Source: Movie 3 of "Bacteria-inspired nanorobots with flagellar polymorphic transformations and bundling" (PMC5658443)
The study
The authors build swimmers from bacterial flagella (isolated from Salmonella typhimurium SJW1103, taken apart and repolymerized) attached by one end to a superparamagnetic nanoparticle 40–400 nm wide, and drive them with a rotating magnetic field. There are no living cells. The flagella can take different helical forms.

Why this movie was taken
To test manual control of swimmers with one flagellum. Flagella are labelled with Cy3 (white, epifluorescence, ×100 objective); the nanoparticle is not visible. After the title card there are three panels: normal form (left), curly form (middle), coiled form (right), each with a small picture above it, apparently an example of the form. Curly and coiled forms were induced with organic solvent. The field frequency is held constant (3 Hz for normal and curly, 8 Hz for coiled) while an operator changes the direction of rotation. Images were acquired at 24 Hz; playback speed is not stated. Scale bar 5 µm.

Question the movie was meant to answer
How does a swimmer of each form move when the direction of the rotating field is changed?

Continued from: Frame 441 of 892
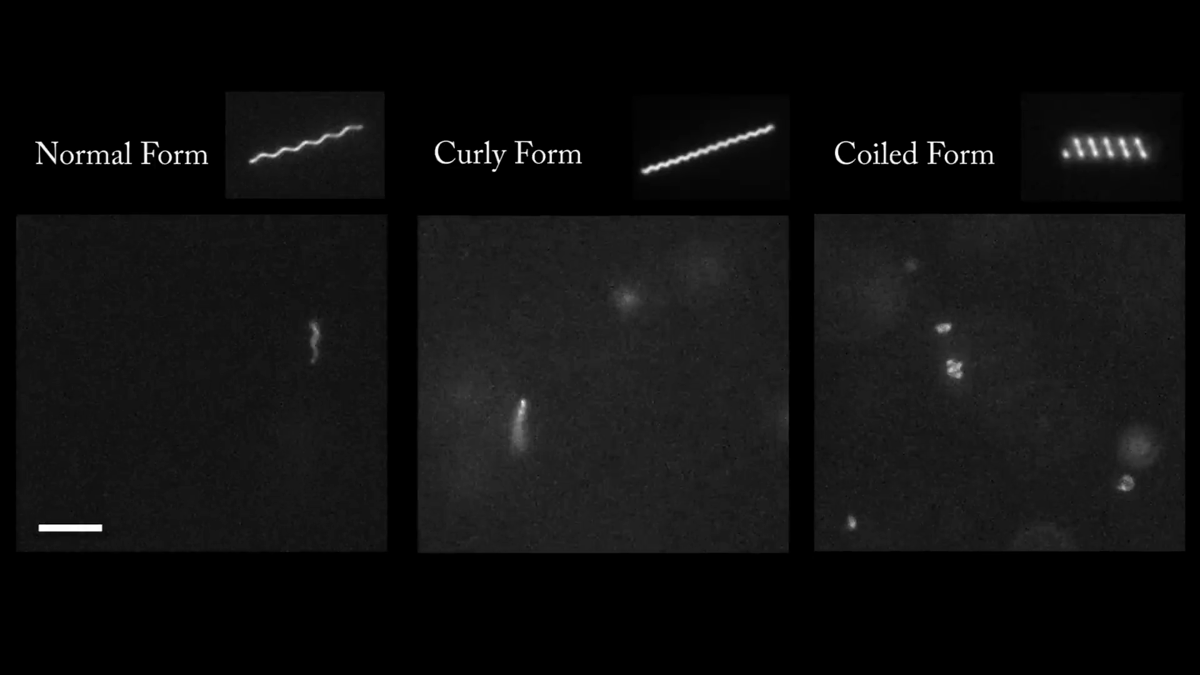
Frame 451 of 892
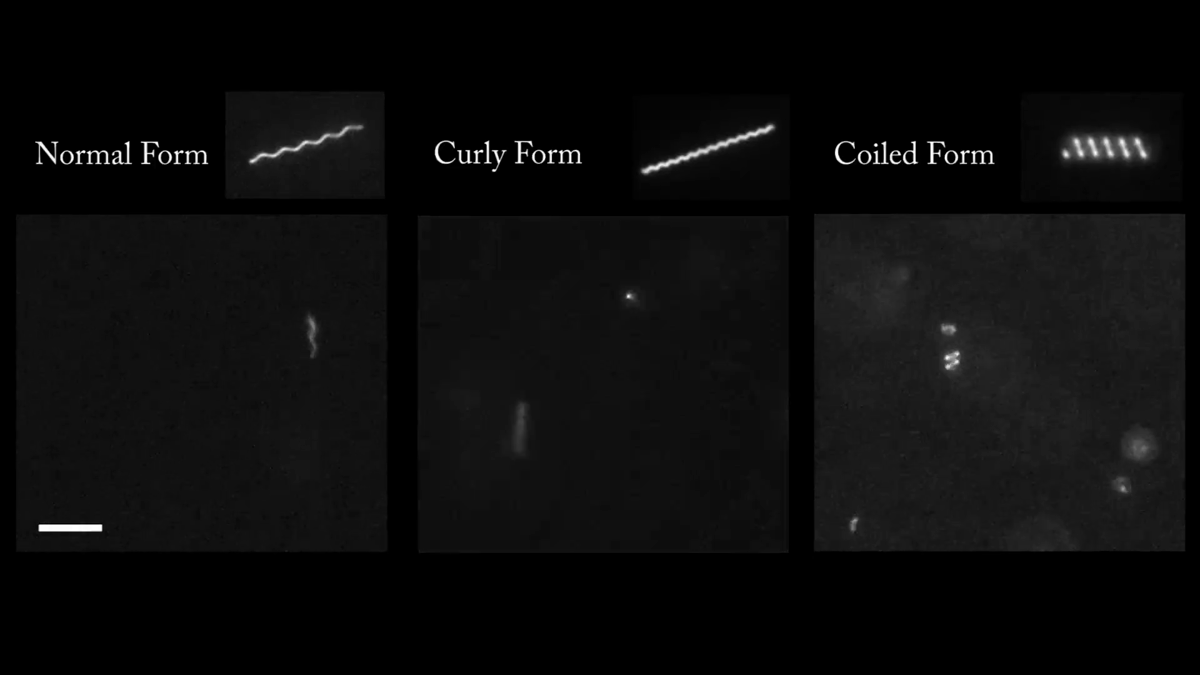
The three swimmers keep pushing along their axes over this short interval, and none is steered into a new heading. The normal filament advances about 0.5 µm. The curly filament advances only about 0.3 µm toward the end that had left focus. That filament is now almost evenly blurred along its length, its other end having softened too, so it has probably levelled just outside the focal plane. This weakens my suggestion that an out-of-plane turn was beginning. Its dimming coincides with darkening of the whole field, so it reflects a display or exposure change rather than lost dye. Its short neighbour contracts from a haze to a sharp point, consistent with a helix entering focus nearly end-on.

The coiled swimmer advances most, about 0.7 µm, while its nearest neighbour mainly shifts sideways, so the gap closes from roughly 3.3 to 2.5 µm; such relative motion favours propulsion over shared drift. Its bands break into spots and re-form within a few frames, as expected of a coil turning at several hertz, although wobble could contribute.

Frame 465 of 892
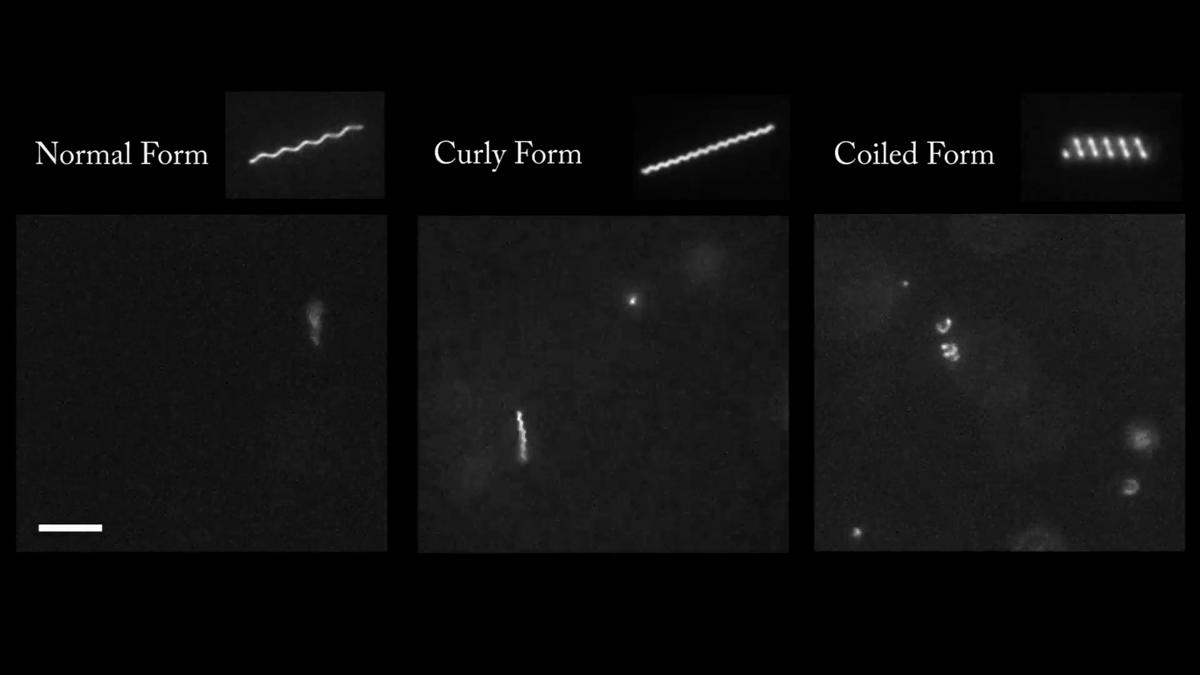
The curly filament returns to the focal plane with its helix intact, its trailing end sharpening first and the leading end last. It therefore re-enters slightly tipped and then levels, which confirms that the earlier fading was not lost dye and makes an out-of-plane steered turn less likely. It swings only 5–10° in the plane, within its usual wobble. Its slide of about 0.6 µm comes mostly early, and its nearly end-on neighbour shifts about 0.4 µm in much the same direction, so drift may supply much of that movement.

The normal filament still advances, by just under 1 µm, while its leading end blurs, so it is now the one tipping out of plane.

The coiled swimmer gains about 0.7 µm, its bands breaking into spots and re-forming, and closes on its neighbour to about 2.1 µm. That coil, opening into a hooked ring, now shares part of the advance; fluid pushed ahead of the swimmer could contribute, as could local drift. No swimmer changes course in this interval.

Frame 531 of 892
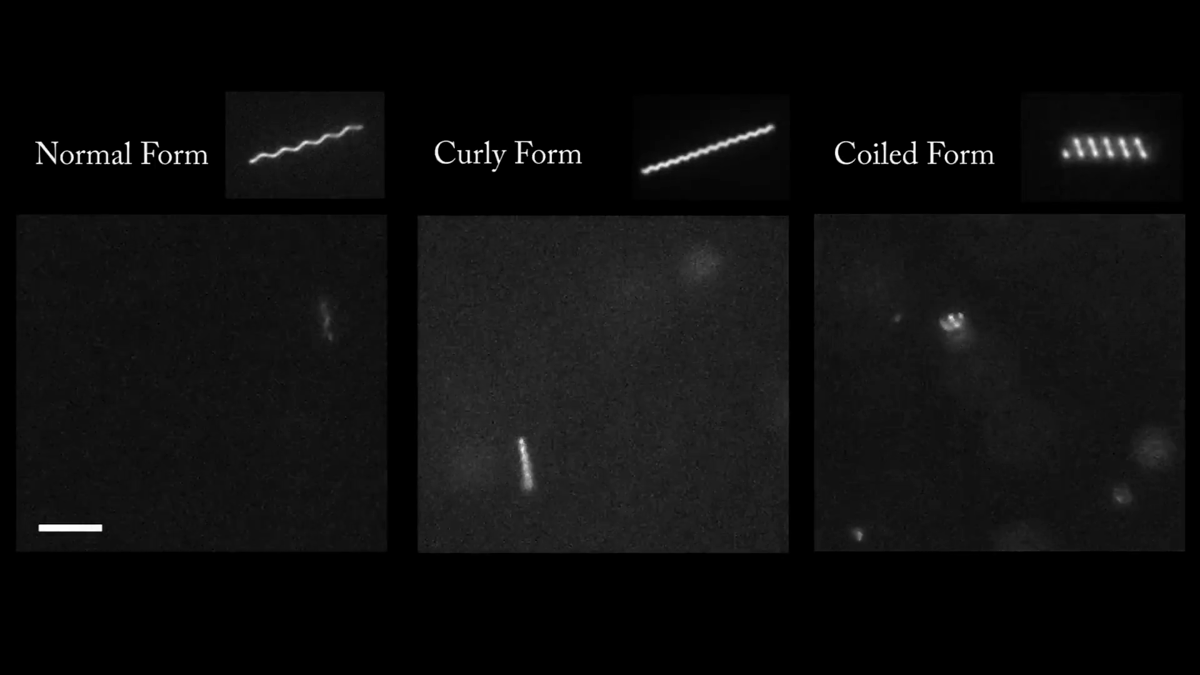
The coiled swimmer catches its nearest neighbour and passes it at a different depth. The neighbour blurs as the gap closes, then its haze shifts from ahead of the sharp turns to behind them, with no sign of lasting attachment. The sharp coil keeps the several bands of the swimmer, which the one-turn neighbour lacks, so it is very probably the same object, gaining about 2.4 µm, mostly before the overlap. From about frame 519 its stack no longer lies along the old path but swings and stays oblique to it, so a second turn is probably beginning; drag between the pair could also have slowed or tilted it. The haze ends slightly behind its start, which weakens my idea of fluid pushing the neighbour along.

The curly filament advances about 2.2 µm lengthwise, briefly leaves focus, then swings about 20–25° one way and back. That exceeds its earlier wobble, but its heading ends within about 5° of the start, so precession, thermal rocking or a brief field tilt remain possible. Its short neighbour leaves focus without following it.

The normal filament gains about 0.8 µm lengthwise, then stops near frame 505 and shifts about 0.9 µm sideways, rocking as its waves re-emerge. The waves appear to keep running backward into the pause, so the helix probably has not stopped turning; tilting, a field change or later loss of synchrony could cost it headway.

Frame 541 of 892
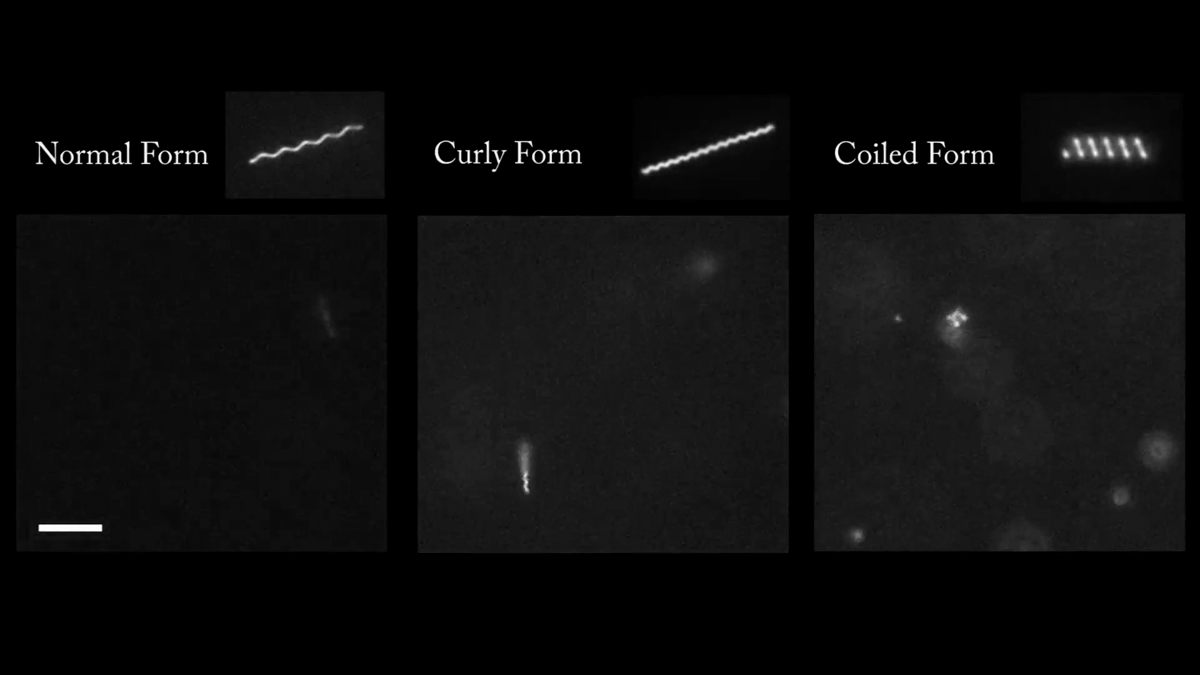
The curly filament pitches out of the focal plane while barely translating, about 0.2 µm, so it is changing attitude more than swimming. At first one end is sharp and the other blurred; the sharpness then passes along the filament until only the opposite end shows its short waves. In-plane heading changes by only 5–8°. Judged by the normal helix's roll, this interval spans about one 3 Hz field turn, and since the new tilt deepens without reversing, simple precession at the drive frequency fits poorly. A magnetic torque from a tilted field, or thermal rocking, could do it. An already tilted filament shifting in depth could also contribute, but the broader final blur suggests the tilt really steepens.

The normal filament stays in place and fades, its waves lost again, so its headway has not visibly resumed. The coiled swimmer gains up to about 0.4 µm, its bands regrouping into spots as it spins or tilts. Its stack now lies about halfway between its old line of travel and the perpendicular to it, so its suspected turn is holding rather than rocking back. Its neighbour stays blurred just behind, supporting a pass at different depths. The normal and curly forms show no in-plane steered turn.

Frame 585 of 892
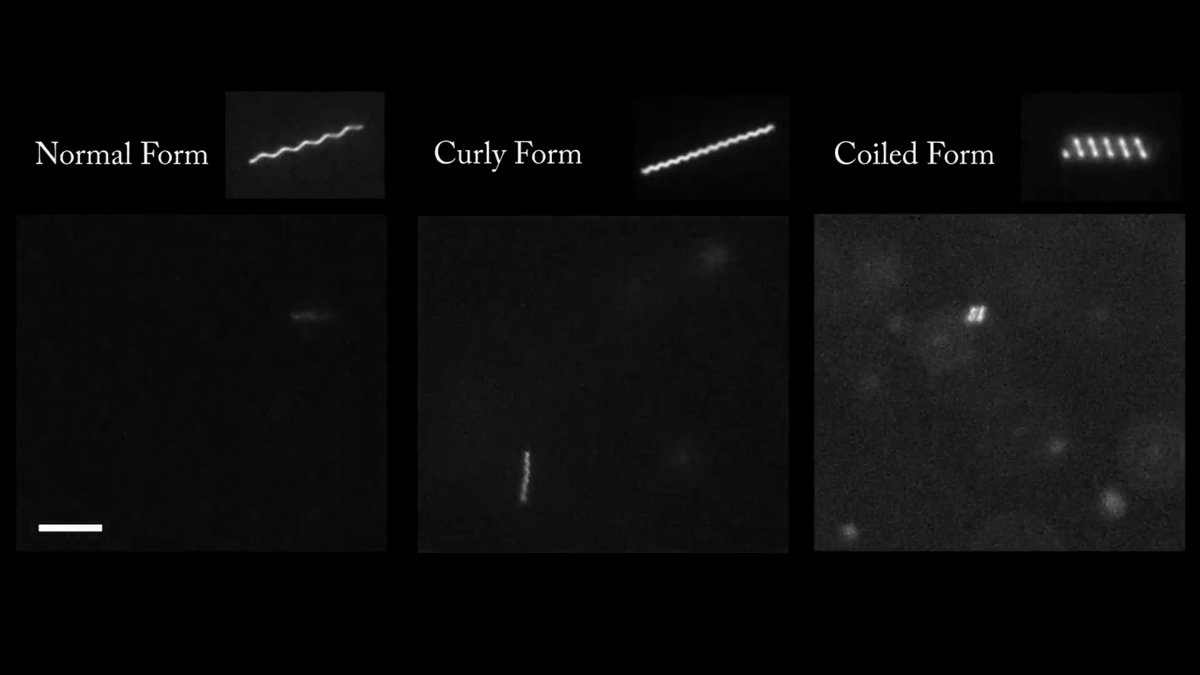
The normal swimmer now makes its first convincing turn, swinging about 70–75° and keeping its new orientation. It stays on its old axis at first, then shortens to a pair of spots near frame 557 before lengthening on the new one, so the helix probably passes partly through depth. It then travels about 1 µm along that axis, indicating that headway has resumed. A magnetic torque following a redirected field fits this sequence better than thermal tumbling, though a single turn without a readout of the field cannot prove it.

The coiled swimmer completes its second turn at much the same stage. Its stack rotates by a further 40–50°, from oblique to roughly perpendicular to the way it lay before it passed its neighbour, and its path bends to match as it gains about 1.6 µm. It blurs midway, but sharp bands on both sides of that gap show the new axis, so steering is likely. Its neighbour moves the other way and defocuses, supporting a pass without attachment.

The curly filament levels quickly and slides just under 1 µm lengthwise, its heading rocking only about 10–15°. The previous steepening was therefore temporary, favouring rocking over a sustained steered turn.

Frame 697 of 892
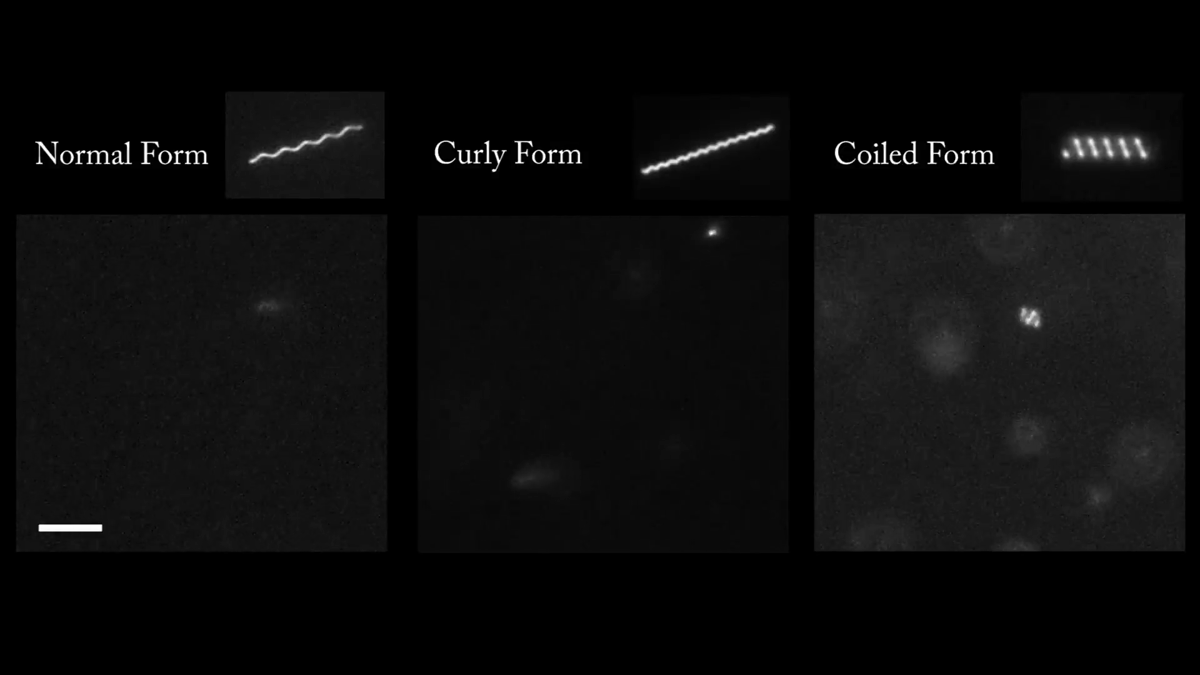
The curly filament now makes its largest reorientation, about 80°, while its centre shifts only about 1 µm. One end blurs, it shrinks to an end-on spot, reappears obliquely, becomes a spot again, and ends as a defocused streak. The whole helix has swung through depth, probably under magnetic torque, and any swimming toward or away from the objective would not register as in-plane travel. Its short neighbour sharpens to a point, tilts and returns to a point at about the same times, although along a different in-plane direction. That weakens my reading of its motion as purely thermal: both may respond to the field, but coincidence remains possible.

The normal filament advances about 3.4 µm along its new axis, and the coiled swimmer gains about 4.2 µm along its new course while several neighbours stay nearly in place. These sustained headings strengthen the case for steering in both. At the roll rate measured in the normal helix, and if the coil follows its field on the same clock, they gain about 0.3 and 0.13 µm per turn, close to before, so turning did not visibly impair propulsion.

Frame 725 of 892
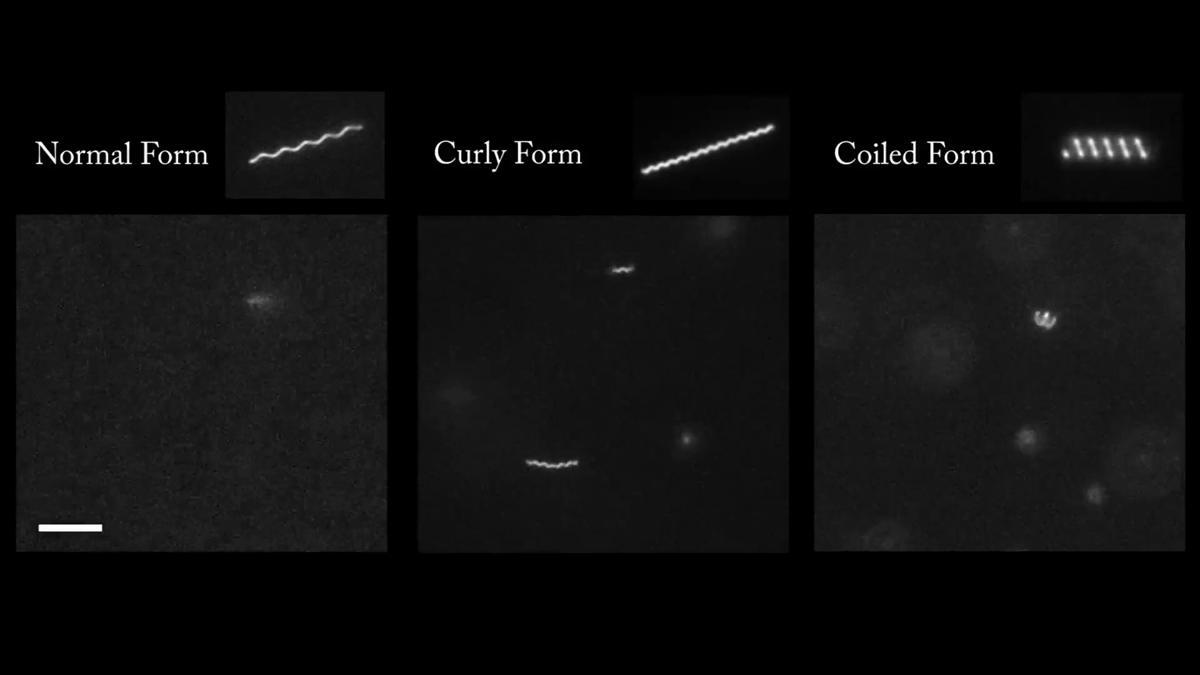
The curly filament levels back into the focal plane with its short helix intact, completing the swing through depth rather than reversing it, and lies about 15–20° from its last blurred projection. Its centre moves about 1.7 µm, partly sideways, so drift or movement through depth may contribute. Once sharp, the filament is slightly bowed, and the bow flips to its other side while the ends stay nearly aligned. A stiff, gently bent flagellum rolling about its long axis would do this, making it the best sign so far of rotation in this form, although bending is possible.

A different short helix comes out of haze and levels almost parallel to it, which favours a shared field response, but the previously point-like neighbour defocuses instead, so chance remains possible.

The normal filament, still tilted with its leading end intermittently sharper, advances about 0.8 µm. The coiled swimmer gains about 1.1 µm while a nearby coil barely moves, its turns now showing as open arcs, as an obliquely viewed coil would. Neither makes another clear steered turn.

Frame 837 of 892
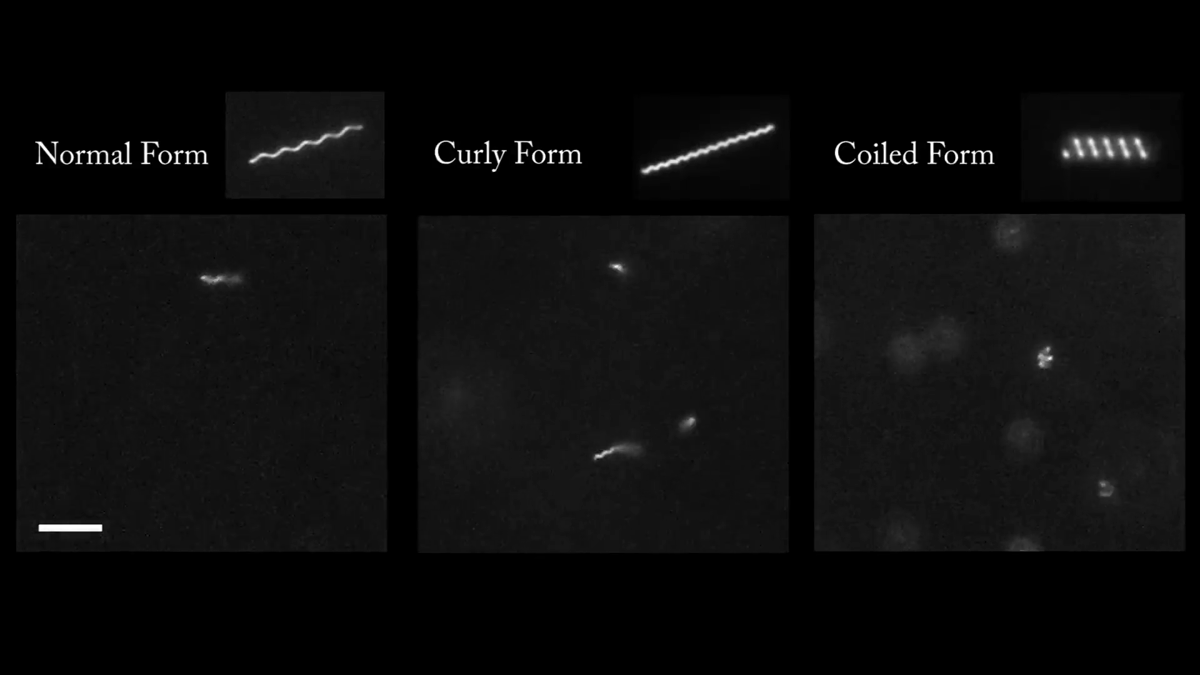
The coiled swimmer makes a third turn. After a small shift of about 0.4 µm it leaves its course at about a right angle and gains about 3.3 µm on the new line. Its bands, which had been stacked along the old course, pass through oblique and ring-like views around frames 741–765 and then stack along the new one. A helix swung onto a new axis explains this; a reversed rotation would have sent it back along its old line with the stack unturned. It closes on a coiled neighbour from roughly 9.7 to 6.1 µm while nearby coils move 1 µm or less, so drift cannot explain the change.

The curly filament travels about 5.4 µm along the axis it acquired in its swing through depth, fastest at first, so the reorientation was followed by sustained swimming. It leaves focus, then re-emerges with its heading rocking about 10–15° either side and its path bending gently, which may be wobble as much as steering. The short helix that had levelled parallel to it swings roughly 65° and partly back, so my suggested shared field response now looks more like chance.

The normal filament advances about 3 µm lengthwise and shifts sideways. Sharpness passes from its trailing end to the whole helix, then to its leading end, as rocking through depth would produce, while its waves keep running backward once every nine to ten frames.

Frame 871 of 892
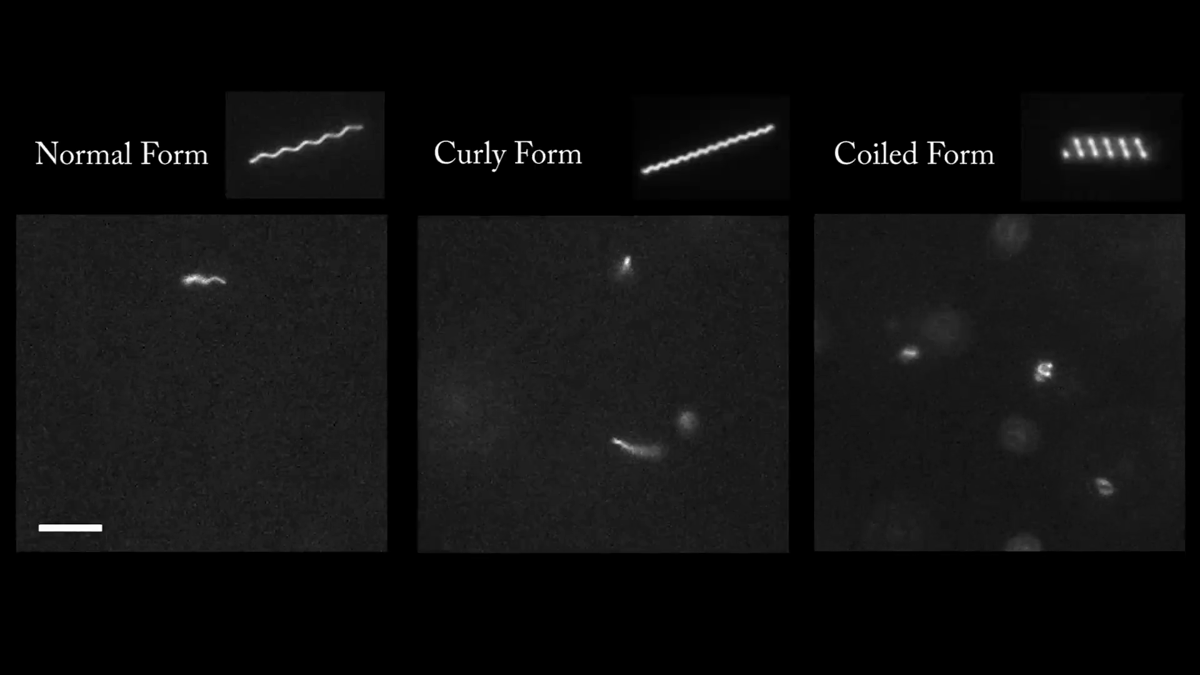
The curly swimmer advances about 1.5 µm while rocking rather than turning. Its long axis swings by about 25° and its slight bow, flipping from side to side, makes the change look larger, but its path does not follow: the filament keeps travelling close to its earlier line, on the opposite side from the new tilt. One end remains sharp and the leading end fades, so the helix also tilts through depth. Wobble of a helix not quite aligned with its field, known in other magnetic helices driven at a few hertz [PMC8154323], or thermal rocking, fits better than a redirected field. Its short neighbour stays nearly in place, so the filament is moving through the fluid. The upper short helix passes through an end-on point and comes out on a very different heading, so a common rotation still does not fit.

The normal filament advances about 1.4 µm with its heading held, its waves coming back into focus as it levels from the earlier rocking.

The coiled swimmer keeps its new course, gaining about 1 µm while neighbouring coils barely move. Its turns flicker between ring, spots and bands, but the bands when clear are still stacked along the path, as expected of a helix that swung round and then swam on.

